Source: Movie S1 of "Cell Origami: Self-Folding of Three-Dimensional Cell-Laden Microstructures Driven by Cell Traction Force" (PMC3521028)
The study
The authors make small, transparent parylene plates on glass, coat them with fibronectin so that cells attach, and coat the glass between them with MPC polymer so that cells do not. They study how the traction force of adherent cells acts on plates that are no longer held to the glass.

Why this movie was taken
It is the basic test on pairs of plates without a flexible joint. Cells are cultured for 24-48 h on side-by-side plates, and can stretch across the gap. A thin gelatin layer (0.05-0.1%) holds the plates down; a glass tip on a micromanipulator pushes plate edges to trigger detachment. The view is transmitted light, apparently phase contrast, with no fluorescent marker. The first frame shows six pairs in three rows and two columns. The cell type is not stated for this movie (probably NIH/3T3 fibroblasts). Plates are probably about 50 µm wide; the scale bar has no printed length. The label reads "speed: x4"; there is no clock.

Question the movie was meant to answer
What, if anything, happens to the plates and their cells when a plate is detached from the glass?

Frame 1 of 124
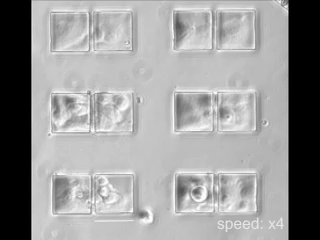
Adherent cells, probably fibroblasts, are sitting on paired parylene plates in a mechanical stalemate: they can pull, but their footing cannot yet yield. In such cells generally, integrins grip fibronectin and link it through focal adhesions to actin bundles, which myosin II keeps under tension. The adhesions pass that inward pull to the plate, and here the gelatin and glass beneath presumably balance it. A cell spanning the gap would pull its two plates toward each other, and because its grip lies on the upper face, above the plate's base, it could also tend to tip them upward. Pushing an edge free will test whether this stored tension is enough to move a plate.

For now all six pairs lie flat, with square, sharp outlines and narrow, even gaps, so any traction is still being resisted. Most plates carry low-contrast, uneven texture that fits thinly spread cells, while a few bright, rounded bodies, notably on the lower pairs, are probably weakly attached, dividing or dying cells. The glass between pairs has no spread cells, as expected if MPC blocks attachment. Faint material crosses some gaps, especially in the lower pairs, and may be cell bridges, but phase contrast alone cannot show which cells span them or how hard they pull.

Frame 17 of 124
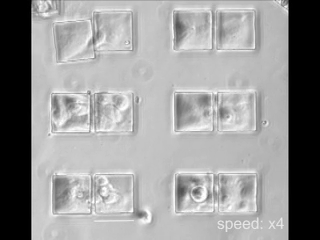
The first plate has lost its hold on the glass, and the cell that appears to span the gap now probably tethers it elastically to its still-anchored neighbour. Early in the interval, the left plate of the top-left pair slides along the glass, turns slightly and closes the gap. The tip comes in over its outer corner, carrying a stuck square body, probably another plate with cell material on it, so this push probably explains the slide and turn. When the tip pushes again, the plate slides and turns further, then springs more than halfway back once the tip withdraws. That return fits a stretched cell bridge pulling back, although yielding gelatin could also recoil.

A continuous ridge of cell material, with a dark spot at the junction, crosses from one plate to the other, supporting a bridging cell there. The freed plate keeps its full square outline, so traction has not visibly lifted it, perhaps because gelatin still holds part of its base or its edge now jams against the neighbour. The five untouched pairs stay put, so cell pull alone does not visibly overcome their anchorage over this interval.

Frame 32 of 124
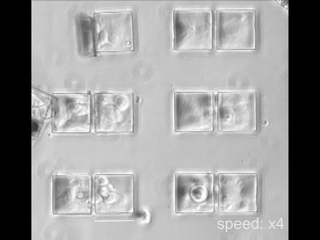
The bridging cell now appears to fold the freed plate upward, turning its stored tension into movement. The tip first pushes the plate again and twists it further. Once the tip backs off, the plate swings back into line with its neighbour, against the push, and its outer edge then rises. Its outline narrows steadily to less than half its width, darkening as it leaves focus, while the shared edge stays put like a hinge. Folding continues as the tip moves away to the middle-left pair, so pushing cannot be driving it.

The second push probably broke the last gelatin hold, supporting the earlier guess. Actomyosin pulling across the upper faces, above the hinge, would then rotate the plate. The cell's ridges still converge on that hinge, and the anchored neighbour stays flat. The quick response fits release of existing tension rather than assembly of new contractile machinery, though no cell-free plate here rules out curling of the parylene itself.

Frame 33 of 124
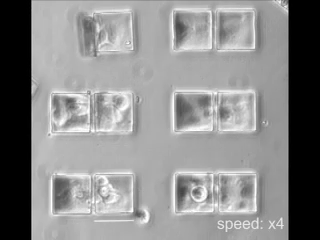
The folded plate stays up without any contact from the tip, so the bridging cell probably keeps it under sustained tension rather than giving one brief recoil. Its outer edge draws slightly closer to the hinge, fitting a little more folding, and bright cell material stands out along the shared edge, where the cell may be bunching as it shortens. The change is small, and the whole field darkens at once, so the plate's darker tone is not evidence of further lifting.

The middle-left pair gives a useful contrast. The tip has gone, and what remains beside the pair is a corner of a separate body, probably the plate it had carried. The contact over the outer corner of the left plate has ended, yet both plates remain flat and square, with their gap open and the cells on them little changed. That contact probably did not break the gelatin hold, so whatever traction these cells exert is still resisted. This supports anchorage release, not touch alone, as the condition for folding.

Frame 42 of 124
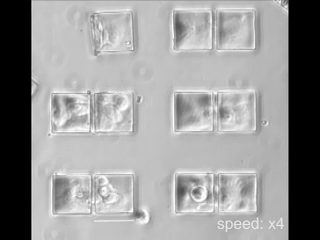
The bridging cell keeps rotating the freed plate with no tip in view, so it is probably still shortening actively as well as holding tension. The plate's visible width shrinks steadily from under half its original to a thin strip at the hinge, meaning it now stands nearly upright. Because width changes most steeply near vertical, this fits a roughly even rotation rather than a late acceleration.

Fluid drag on so small a plate should be slight, so the pace is probably set by myosin pulling against the cell's own viscous, crosslinked actin network. The initial lift may have used stored tension, with continued contraction taking over. Cell ridges crowd more tightly along the hinge, as expected if the cell is drawn into the closing angle, though the tilted plate itself complicates that view. With no built-in joint, the cell is the likeliest link, which makes parylene curling alone less convincing. The anchored neighbour and the five other pairs remain flat.

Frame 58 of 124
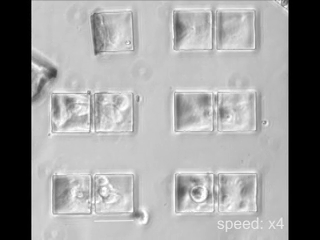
The bridging cell appears to have carried the freed plate past upright, so it now leans over its anchored neighbour. A dark band spreads gradually from the hinge across roughly the nearest third of that neighbour, and the cell's bright ridges there lose contrast, as expected if they are now seen through an overhanging, out-of-focus plate. A shadow or a change in the cell's thickness could contribute. The cell sits inside the closing angle, so further shortening would keep drawing the two faces together; past vertical, the plate's small weight may help.

On the middle-left pair, the tip returns, passes over the outer upper corner of the left plate and backs off. The cell margin near that edge looks slightly rearranged, perhaps by contact, but the plate stays flat and square with its gap open. Gelatin probably still holds enough of its base to resist traction, again pointing to detachment as the trigger.

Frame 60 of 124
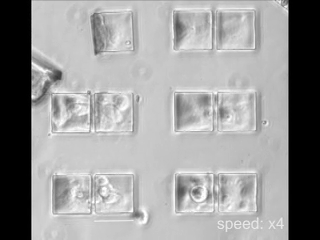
The bridging cell seems to keep drawing the freed plate down over its anchored neighbour, still without help from the tip. The dark band beside the hinge now ends in a clearer, nearly straight margin, roughly a third of the way across the neighbour, and cell texture shows through it. A defined margin fits the free edge of a transparent plate coming closer to focus as it descends, which favours an overhanging plate over a shadow or thicker cell. The change is small over so short an interval, so it shows continued closure but not its rate. Actomyosin shortening inside the closing angle probably still drives it, perhaps with a little help from the plate's weight.

The cells on the middle-left pair show no matching response. The tip advances toward the left plate's outer upper corner, but both plates stay flat with their gap open, so any traction there remains held by the anchorage.

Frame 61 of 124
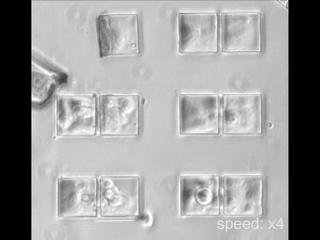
The cells make no large mechanical change over this interval. All six pairs and the tip shift together by about the same amount, so the stage was probably moved, and this displacement is not traction.

The folded plate travels with its anchored neighbour and keeps its place along the shared edge, so the bridging cell's adhesions appear to hold the two together. The dark overhang still covers roughly the nearest third of the neighbour. Its edge advances by only about one-hundredth to one-fiftieth of a plate width, in line with the slow spread before it, so contraction probably continues at a low rate, although so small a step cannot by itself exclude a stall.

The middle-left pair stays flat with its gap unchanged and the tip no nearer its corner, so its anchorage still appears to resist whatever pull its cells exert.

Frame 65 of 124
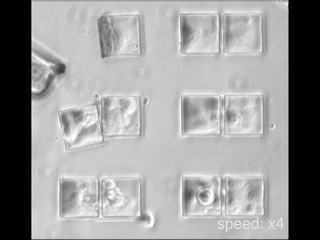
The cells on the middle-left pair lose part of their anchorage: their left plate breaks loose, but their pull does not yet lift it. The tip pushes its outer upper corner, and the plate abruptly slides and turns so that its lower inner corner meets the still-flat neighbour. This direction fits an off-centre push, so the turn is not evidence of contraction, though a cell tether across the gap could help hold the inner edge close.

The spread cell rides along with its broad shape and ridges largely preserved, so its adhesions to the fibronectin-coated face appear to survive the jolt. After the tip backs off, the plate neither swings back nor narrows. Residual gelatin may still hold its base, contact with the neighbour may block it, or the cells bridging the pair may pull too weakly. The first plate also slid before folding, so displacement alone need not mean complete release.

The top-left bridge keeps its plate folded, and the overhang creeps forward by only about one-fiftieth of a plate width, more slowly than before.

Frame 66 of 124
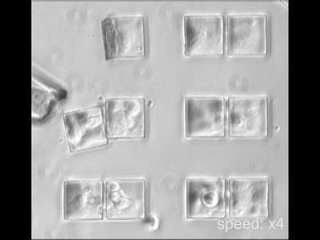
The cells make no visible mechanical change over this short interval. All six pairs shift together by about the same amount, so the stage probably moved and this displacement is not traction.

The loosened middle-left plate travels with its neighbour, keeping the same tilt, full width and corner contact, so its cells are neither turning it back into line nor lifting it. Something still balances whatever pull they exert, most likely leftover gelatin under the base, though jamming against the neighbour or a weak or missing cell bridge would look the same. The cell's broad ridges are unchanged, which again suggests its adhesions survived the earlier push. The tip now approaches the plate's outer upper corner without clearly moving it, so another push could help separate these possibilities.

The folded top-left plate holds its position over its neighbour, consistent with sustained tension in the bridging cell or with a stall.

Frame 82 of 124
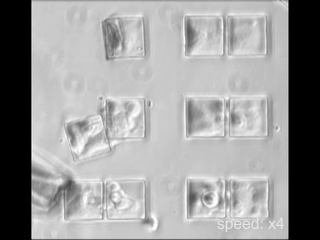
The middle-left pair now shows that its plates are probably tied together by a cell, yet that cell's pull still does not lift the loosened plate. Early in the interval a second push slides the plate further along its neighbour and turns it a little more. A bright, tapered web then spans from its lower inner corner to the neighbour's lower edge, as expected of cell material stretched between adhesions on both plates. The cells on the neighbour are also dragged in the direction of the push, by about one twenty-fifth of a plate width beside the gap and less further away, while the neighbour's outline stays put. This graded strain makes a missing bridge unlikely. With the tip gone, the web does not visibly shorten, the strain persists and the plate neither swings back nor narrows, so residual gelatin, jamming or an off-centre, weak tether may be resisting it.

On the top-left pair, the overhang darkens and its margin grows sharper, bowed and slightly further across the neighbour. Other plates keep similar focus, so slow contraction now looks likelier than a stall. The tip reaches the bottom-left pair, whose plates remain flat with their gap open.

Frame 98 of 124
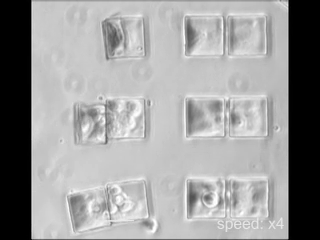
The cells tying the middle-left pair together now probably lift their loosened plate, as on the first pair. The plate holds still until the tip sweeps against its lower outer corner, toward alignment with the neighbour. The plate abruptly turns back in that same direction, so the push probably starts the realignment, unlike on the first pair, where the swing went against the push. The plate moves a little further as the tip backs off, the stretched web disappears from the gap, and the outer edge keeps rising without contact, narrowing the plate to about four-fifths of its width. The tip cannot explain that lifting. Stored actomyosin tension probably powers it once the jolt breaks residual gelatin or jamming, so the weak tether I considered at frame 82 now looks unlikely.

Just before this, on the bottom-left pair, the tip's push closes the gap and turns both plates together, so the neighbour has slipped too. Both remain flat, and contact alone could transmit that turn, so it does not prove a cell bridge. The top-left overhang spreads slightly further, fitting slow continued contraction.

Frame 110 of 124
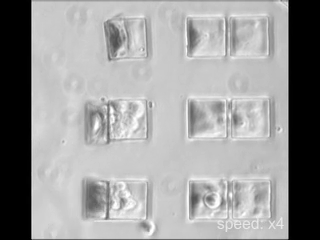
The cells on the bottom-left pair now probably fold their freed plate, a third case of the same response. The tip pushes the plate's lower outer corner and turns both plates back level as a unit, still flat. As the tip withdraws, the left plate rises about the shared edge, narrowing quickly to about four-fifths of its width, then more slowly to about two-thirds, and darkening. A cell bridge across the seam, left open at frame 98, is now likely. These widths correspond to a tilt of roughly 30 degrees within one frame, then only about 15-20 degrees more over the next four, so rotation itself slows. That course fits release of stored actomyosin tension followed by slower contraction, though a damped elastic recoil would also slow. The neighbour stays flat although it slid earlier, so some gelatin probably still holds its base.

The middle-left cells continue lifting theirs without the tip, from about four-fifths to three-fifths of its width, while a bright cell ridge sharpens on the tilting face. The top-left fold changes little, and the three untouched pairs remain flat, again pointing to detachment as the trigger.

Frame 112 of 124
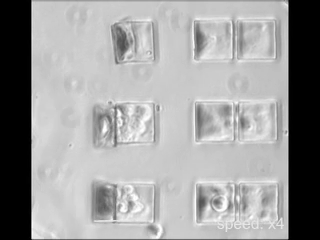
The cells on the two recently freed pairs keep folding their plates over this short interval. All six pairs shift together by about the same amount, so the stage was probably moved, and that shared displacement is not traction. Relative to their hinges, however, both tilted plates narrow: the bottom-left from about two-thirds to about three-fifths of its width, and the middle-left slightly, from about three-fifths.

No tip touches either plate, and the steps continue the preceding trend, so the bridging cells probably go on shortening while they bear the load through the move. The bottom-left plate, freed later, still narrows faster, as expected if its cells are at an earlier stage of tension release. The bright cell ridge on the middle-left tilted face and the lobed cells beside the bottom-left hinge keep their broad form.

The top-left overhang keeps its place over its neighbour, with no measurable closure here. The three right-hand pairs stay flat with their gaps open, so their anchorage still resists any pull.

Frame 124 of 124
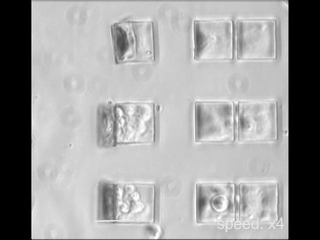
The cells bridging the middle-left and bottom-left pairs keep folding their freed plates with no tip touching them. Both plates narrow gradually, from about three-fifths to a little under half their full width, while their neighbours stay flat. The tilt grows by only about 0.5 to 1 degree per frame, far slower than just after release. This slow, fairly steady rotation fits continued myosin contraction against the cells' own viscous resistance, although slow viscoelastic recoil could contribute.

On the bottom-left neighbour, the lobed cells shift and bright material gathers along the hinge, as expected if shortening cells bunch there. The bright ridge on the middle-left plate narrows and dims, probably because its face is tilting away. On the top-left pair the dark core of the overhang no longer spreads, but its bowed outer margin creeps slightly further, so that fold is near its limit without clearly having stopped.

The three unprobed pairs remain flat to the end. Three folds after detachment support anchorage release as the trigger, with cell traction the likely motor, though without contraction-blocked or cell-free plates this remains an inference.

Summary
Adherent cells grip fibronectin-coated plates and, as known from other work, pull inward through myosin-tensed actin linked to integrin adhesions. Gelatin and glass resist that pull, so all six pairs begin flat (frame 1). When a tip frees one plate, cells bridging to its neighbour probably rotate it about the shared edge.

The top-left plate slides by frame 4, springs partly back after a second push (11-12), begins to lift at 24-25, falls below half its width by 32, stands nearly upright by 42 and appears to lean over its neighbour by 58. The overhang's outer margin reaches nearly half-way across by 98 and slightly beyond half by 124, while its dark core stops spreading. The middle-left plate breaks loose at 62 but stays flat to 93; a second push (68) drags cell material on its neighbour, evidence of a bridge. A nudge at 93-94 realigns it, and it then rises without contact. The bottom-left pair slides at 90-91, is pushed level at 103, and its left plate rises from 106. Both later plates narrow to just under half width by 124. No clock is shown, so times are frame numbers.

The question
Detached plates fold upward about the edge they share with their neighbour, apparently pulled by cells spanning the gap. The movie answers what happens clearly: three probed pairs fold (from frames 24-25, 95 and 106), while the three unprobed pairs stay flat to frame 124. Sliding alone is insufficient, because all three plates lay displaced but flat for a time, the middle-left from 62 to 93; fuller release was probably needed.

It answers why only partly. Continued lifting after tip withdrawal, the spring-back and the strain passed to the neighbour's cells support traction as the motor. In later work, bridging NIH/3T3 cells fold similar plates within 2 min of enzymatic release [PMC5852161], so a pushing tip is not needed. In this study's cardiomyocyte movie, jointed plates fold and flatten repeatedly, which argues against fixed parylene curling. Still, no cell-free or myosin-inhibited plates are shown here, and phase contrast does not show force.

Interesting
First, cells on the middle-left and bottom-left neighbours look more lobed and bright by frame 124 than at frame 1. They may be rounding up as the folding plate stops resisting them, though tilt and focus contribute. Moderately sure of the change, unsure of the cause; live actin and paxillin imaging during release would show whether stress fibres and adhesions disassemble.

Second, the bottom-left plate lifts quickly, then slowly: about 30 degrees within one frame (105-106), nearly 50 by 110 and only about 63 by 124. Stored tension may relax before active contraction takes over, but damped elastic recoil or residual gelatin could also slow it. Sure of the slowing, since it remains after converting width to angle; side-view imaging with blebbistatin, before or after release, would separate the phases.

Third, the dark core of the top-left fold stops spreading while its bowed overhang margin creeps on, by less than a tenth of a plate width (98-124). Trapped cell bulk may prop the plates apart, contraction may be nearly exhausted, or the plate may bend. Low confidence; confocal sections of labelled cells and plates would reveal the shape, and severing the cell bridge by laser would test for remaining tension.

